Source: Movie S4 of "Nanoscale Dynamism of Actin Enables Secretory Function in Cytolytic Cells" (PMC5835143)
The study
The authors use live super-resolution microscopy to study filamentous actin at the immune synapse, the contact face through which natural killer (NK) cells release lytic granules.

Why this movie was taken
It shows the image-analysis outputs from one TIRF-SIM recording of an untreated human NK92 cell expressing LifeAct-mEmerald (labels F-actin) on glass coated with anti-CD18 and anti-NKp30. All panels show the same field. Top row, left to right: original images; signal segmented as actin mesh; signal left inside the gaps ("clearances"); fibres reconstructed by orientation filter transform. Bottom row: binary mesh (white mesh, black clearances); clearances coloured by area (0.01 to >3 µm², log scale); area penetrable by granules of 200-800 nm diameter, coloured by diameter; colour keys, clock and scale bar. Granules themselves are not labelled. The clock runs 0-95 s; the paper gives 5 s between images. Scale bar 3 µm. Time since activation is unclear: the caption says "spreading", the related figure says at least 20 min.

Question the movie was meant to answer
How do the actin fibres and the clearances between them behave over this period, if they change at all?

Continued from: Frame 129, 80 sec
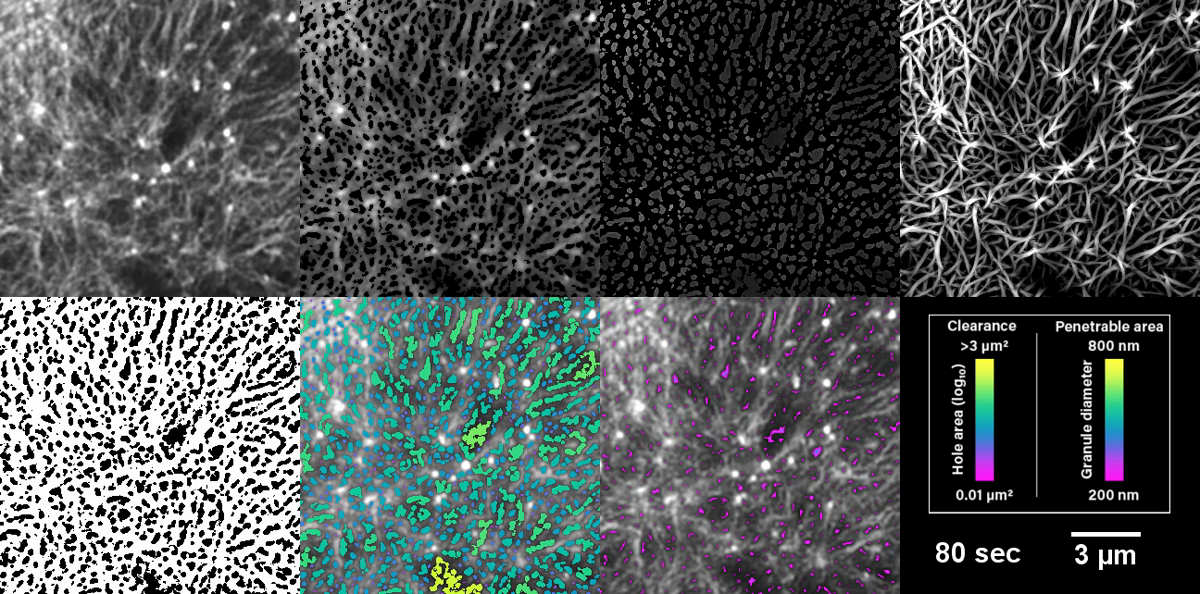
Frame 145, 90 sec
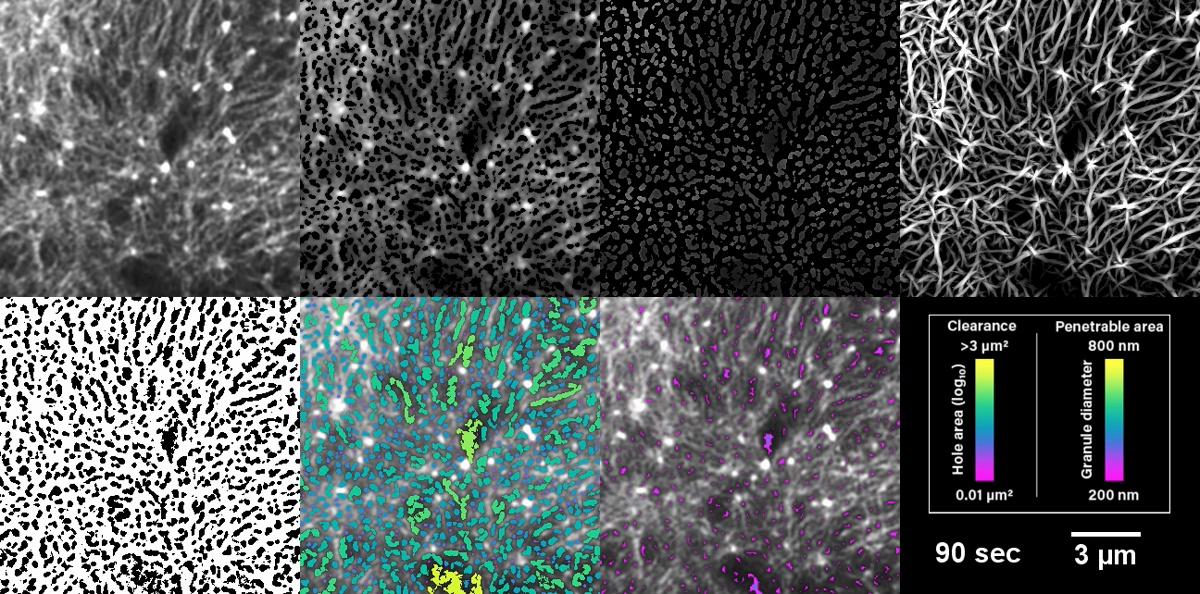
The synapse is again clearing actin from its large opening and widening the passage beside its main node. LifeAct in the large clearing falls by about a sixth from 80 s and its dark area grows from about 2.3 to 3.4 µm², reaching the edge of the recorded field; a modest penetrable strip returns. Disassembly, severing or pulling of filaments toward the rim could do this, as could the membrane lifting.

The node stays put. Its cleft draws into a narrower, longer gap with little penetrable area at 85 s, then by 90 s admits granules of perhaps 350 nm close to the node. Fibres flanking the cleft still meet there, so removal of sparse filaments between them, or their divergence, would suffice. A penetrable gap in the lower mesh appears only for the 85 s image. Nearby, a modest focus brightens by 85 s and is a close pair by 90 s, suggesting local assembly or gathering of actin.

On the far left, fibres converge less clearly on the bright focus because the mesh around it has become so dense. The fibres there stay short and crossed. Image contrast is not falling, so this is probably real structure, although a dense mesh also breaks up traced fibres.

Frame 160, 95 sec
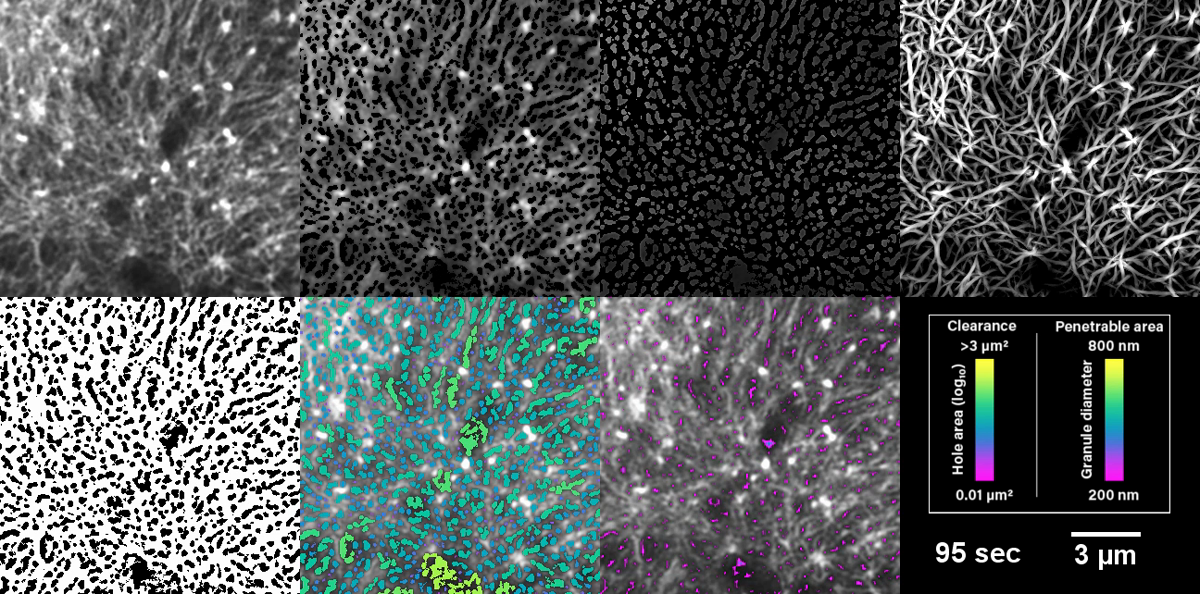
The synapse ends the recording still remodelling its gaps around a persistent node. The node stays put, while its adjoining cleft becomes shorter and broader within 5 s and its penetrable patch shrinks, though its centre would still admit a granule of about 350 nm. The long gap in the mesh below the node also shortens.

Beside the large clearing, an aster brightens and its radiating fibres stand out, consistent with local assembly or gathering of actin. The clearing remains at its emptiest; its fragmented core joins into a more continuous opening, but with less penetrable area than at 90 s. Fibres drawn toward the aster could help clear it, but filament loss or a threshold shift would look similar. On the lower left, a fan of fibres and a curved clearance become distinct.

Over 95 s, then, the main node outlasts the fibres and passages, which are remade within seconds. The broad layout persists only in part: the far-left flank has gained about half again as much LifeAct and turned from aligned fibres into a dense, crossed mesh, and the parallel fibres are less aligned than at the start. Most penetrable area stays near 200 nm; whether granules use these passages is not shown.

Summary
An NK cell must move lytic granules through the cortical F-actin at its synapse, so the gaps in that network set where a granule could reach the membrane. At 0 s the cortex already holds parallel fibres with slits, a crossed mesh with small gaps, and bright actin foci. One central node stays in place to 95 s. Around it, a thick bundle forms (5 s) and thins (10 s), another forms (35 s) and splays (40-45 s), and a strand with a long clearance alongside gathers (55 s) and disperses (60 s). The cleft beside the node loses actin, its dark area about doubling from 0 to 25 s, and then stays dark while its penetrable core widens, breaks up and re-forms. A larger clearing opens (25-35 s), slowly takes up faint actin (to 70-75 s) and opens again (80-95 s). On the far-left flank LifeAct rises by about half from 15-20 s onward, and aligned fibres give way to a dense, crossed mesh. Assembly, disassembly, crosslinking and myosin II pulling could all contribute; none is separated here.

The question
Fibres and clearances are dynamic: they rearrange continually within a persisting, nearly confluent mesh. After 5 s about 65% of gap area is still gap, after 25 s about 45%, against 33% expected by chance; the fine fibre pattern correlates 0.84 with itself after 5 s and about 0.5 after 25 s. Meanwhile gaps cover a steady third of the field. No region of the network drifts coherently, so gaps are remade by local changes rather than carried by a flow. Most penetrable area stays near 200 nm, below the mean granule diameter of about 250 nm measured in primary NK cells [PMC3172219]; the widest opening reaches about 700 nm, at 35 s.

The movie answers clearly that they change, but only partly how. Several openings and closures of the penetrable map (cleft at 65-75 s, clearing at 35-40 s) occur with little change in LifeAct, so thin filaments or threshold shifts exaggerate them; the slower changes in the cleft, clearing and left flank are real changes in signal. The same cell serves as the control in a companion movie; beside it, one cell given jasplakinolide, which stabilises actin, loses its fine pattern more slowly (correlation 0.76 against 0.61 after 15 s). Changes faster than 5 s can be missed, and one cell without a non-activated comparison cannot link the dynamics to activation. Granule passage is not shown.

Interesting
1. The cleft stays beside a stationary node. The node may anchor diverging fibres and keep a local gap available; alternatively, the membrane may lift there. Confidence is moderate for the association, low for the cause. Imaging F-actin with a membrane dye and labelled granules, then ablating the node, would test this.

2. The far-left flank gains actin while whole-cell signal in the companion movie stays level, so actin is probably being assembled or gathered there rather than the whole image brightening. Its fibres shorten and cross, and the parallel fibres also lose alignment, mostly in the first 30-45 s. The synapse may be shifting locally from aligned bundles toward branched actin. Confidence is moderate for the change, low for branching, because crowding also breaks up traced fibres. Labelling or inhibiting Arp2/3 in many cells would test it.

3. Foci differ in lifetime: the central node persists, a pair in the lower mesh appears by 15-20 s and fades by 55 s, a left-hand focus grows to 55 s and is nearly gone by 95 s, and others arise among the parallel fibres from 40 s. In B cell synapses, Arp2/3 inhibition removes similar foci [PMC6917489], and in T cells WASP makes them [PMC4355629]. The node here may be a different, perhaps adhesion-linked, structure. Confidence is moderate for the lifetimes, low for identity. Tracking foci with labelled talin, WASP and myosin II would test it.

